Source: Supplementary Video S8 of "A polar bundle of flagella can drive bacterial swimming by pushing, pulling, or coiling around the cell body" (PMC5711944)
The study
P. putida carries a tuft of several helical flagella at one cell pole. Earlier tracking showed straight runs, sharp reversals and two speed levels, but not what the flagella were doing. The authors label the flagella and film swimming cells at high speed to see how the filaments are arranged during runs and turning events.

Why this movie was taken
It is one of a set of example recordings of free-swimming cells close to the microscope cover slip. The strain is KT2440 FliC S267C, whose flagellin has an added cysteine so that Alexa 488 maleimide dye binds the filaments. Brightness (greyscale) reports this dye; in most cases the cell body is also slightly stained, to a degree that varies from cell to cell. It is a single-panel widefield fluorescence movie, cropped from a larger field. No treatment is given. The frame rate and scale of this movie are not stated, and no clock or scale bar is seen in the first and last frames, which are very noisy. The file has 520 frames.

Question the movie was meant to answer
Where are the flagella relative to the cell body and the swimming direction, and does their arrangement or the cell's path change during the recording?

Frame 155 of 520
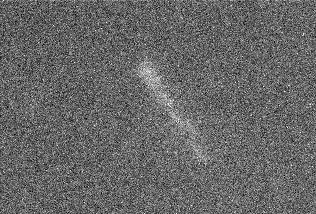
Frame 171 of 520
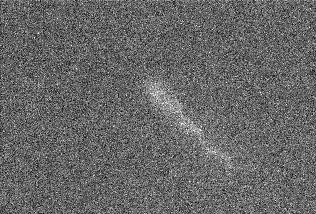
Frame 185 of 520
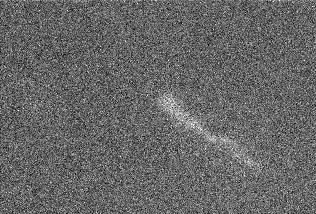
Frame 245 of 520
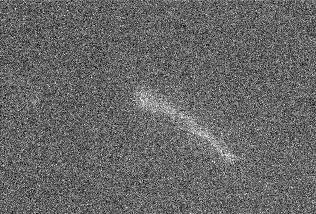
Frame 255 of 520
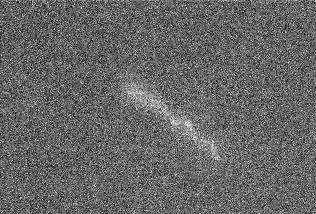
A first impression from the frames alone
The bundle creeps slowly, still in the pulling sense, and then stands still as one intact helix before the reversal. Frames: forward progress stops, the blurred tuft resolves into one strand of about two waves, and its crests first creep toward the body and then hardly move. No separate filaments are seen. Known: at this scale coasting after torque loss is negligible, so creep over tens of frames needs a continuing small torque or an outside drive. Inference: the motors may have weakened together, or some may have switched before others so that opposing torques nearly cancelled within a bundle that stayed together. The second idea would make the pause a visible tug-of-war, distinct from simultaneous switching, and would raise the question of what keeps the tuft coherent when motors disagree.

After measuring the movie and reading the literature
Swimming bacterium's tail creeps, stops, then reverses
In the one reversal filmed in this movie, a Pseudomonas putida cell's rotating tail slows sharply, creeps about 0.7 to 1 turn in the old direction, stands nearly still for some fifteen frames and restarts the other way without visibly splaying apart; why it pauses is untested.

What is untested comes first. Nothing in this movie tests whether motors oppose each other: that needs filaments labelled separately, and the cell may have only one labelled filament. Surface contact could not be tested either. Everything below is one event in one cell.

The cell swims with its tuft in front, stops, and backs away with the tuft behind. Speed falls from 1.23 px/frame (180-186) to 0.15 (188-204), and after the stop the cell returns at 1.29. Frames are all distinct. In a straightened kymograph the helix crests move toward the body at 188-204, the pulling sense, then hardly move at 205-221, and move toward the tip from 222. The creep is 0.060 turn per frame (0.056-0.067 over 20 settings) and the residual motion afterwards 0.006. Total creep is about one turn, but the fit is poor at 186-188 and 202-204, where the tuft kinks; the well-fitted frames give 0.7 turn. The creep is also uneven.

The strand is sharp and the cell nearly stops, so this is not fast rotation sampled at a near-full turn. Body advance falls too, to 0.22 (pole) or 0.11 (centroid) of run speed, against about 0.12 for rotation if the aliased run rate is half a turn per frame. Since drag ends coasting almost at once, 0.7-1 turn implies some persisting torque; this is inference.

An injection test excludes a parallel second strand 5 px or more away at a quarter of the assumed peak brightness, but not a tight bundle, a short filament or one out of focus; the mirror-image version failed. Tuft brightness gives no count. In S3 and S6, whose tufts plainly contain several strands, the tuft loosens or splits at stops. Phase steps there are also near zero, but less coherent and without one sign, a weak negative. The creep with an intact helix was therefore found in 0 of 5 other movies, only 2 of them tested.

The simplest reading is a motor pause, a phenomenon that the paper already reports, in one filament or in motors slowing together. The kink, the sideways swing of the pole and a P. aeruginosa review keep surface contact open. A tug-of-war is merely not excluded. The figures opened, 1-5 and S2, do not show S8. The remaining new detail is that this 'sudden' switch passed through about 36 frames of weak and then almost no net rotation.

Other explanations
1) One labelled filament (overlaps the best explanation), 0.4: for, one strand, and the paper says that pauses typically disassemble bundles; against, no brightness standard, width fits a tight bundle too; tuft brightness 576, 599, 623, 692 from pull through creep and still to push is confounded by focus and gives no count. 2) Surface contact or load, about 0.25: for, filmed near glass, tuft kinks at 200-206, pole swings sideways while the tuft stays, a P. aeruginosa review attributes pauses to contact; against, no tether seen, restart is an orderly reversal. No test was possible. 3) Opposed motors in a coherent bundle, about 0.1: for, only that low net torque and uneven creep permit it; against, nothing shows a second filament, and the visibly multi-strand tufts in S3 and S6 open or loosen at stops. Needed test, sparse or two-colour labelling, cannot be run here. 4) Aliasing, below 0.03: sharp strand and stopped cell. 5) Bending or drift read as phase, below 0.1 for the whole creep, but likely to contribute at 202-204 where the fit fails. 6) Repeated frames: excluded.

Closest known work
Nearest: PMC5711944 (source, opened): the same kind of event, a stop of rotation, including one before a reversal in S3. Left as new: in this one S8 event, the 0.7-1 turn creep in the old sense and the still helix that does not visibly splay. PMC9021275 (opened, passages): simulated pauses between modes, tuft treated as one flagellum, says motors are not always synchronised; no measured creep. PMC9765564 (opened, passages): P. putida stator mutants, runs interrupted by stops; no creep in the passages read. PMC13584743 (opened, passages): P. aeruginosa review, pause state disputed and attributed to surface contact, c-di-GMP/FlgZ slowing of MotCD; single polar flagellum. PMC4817248 and PMC7696710 were seen only in search listings and are leads, not tests. Eight searches at most cannot show absence from print.

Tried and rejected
Frame duplication (excluded). Aliasing as cause of the creep (rejected). Filament count from width (indecisive) and from tuft brightness (rises through the sequence, focus-confounded). Injected second strand: works for offsets of 5 px or more; mirror-path version failed with no value. Same-phase fit in S3 and S6: slow steps, lower coherence, imperfect run controls. Earlier wording 'about one turn' and 'stands still' narrowed to 0.7-1 turn and nearly still.

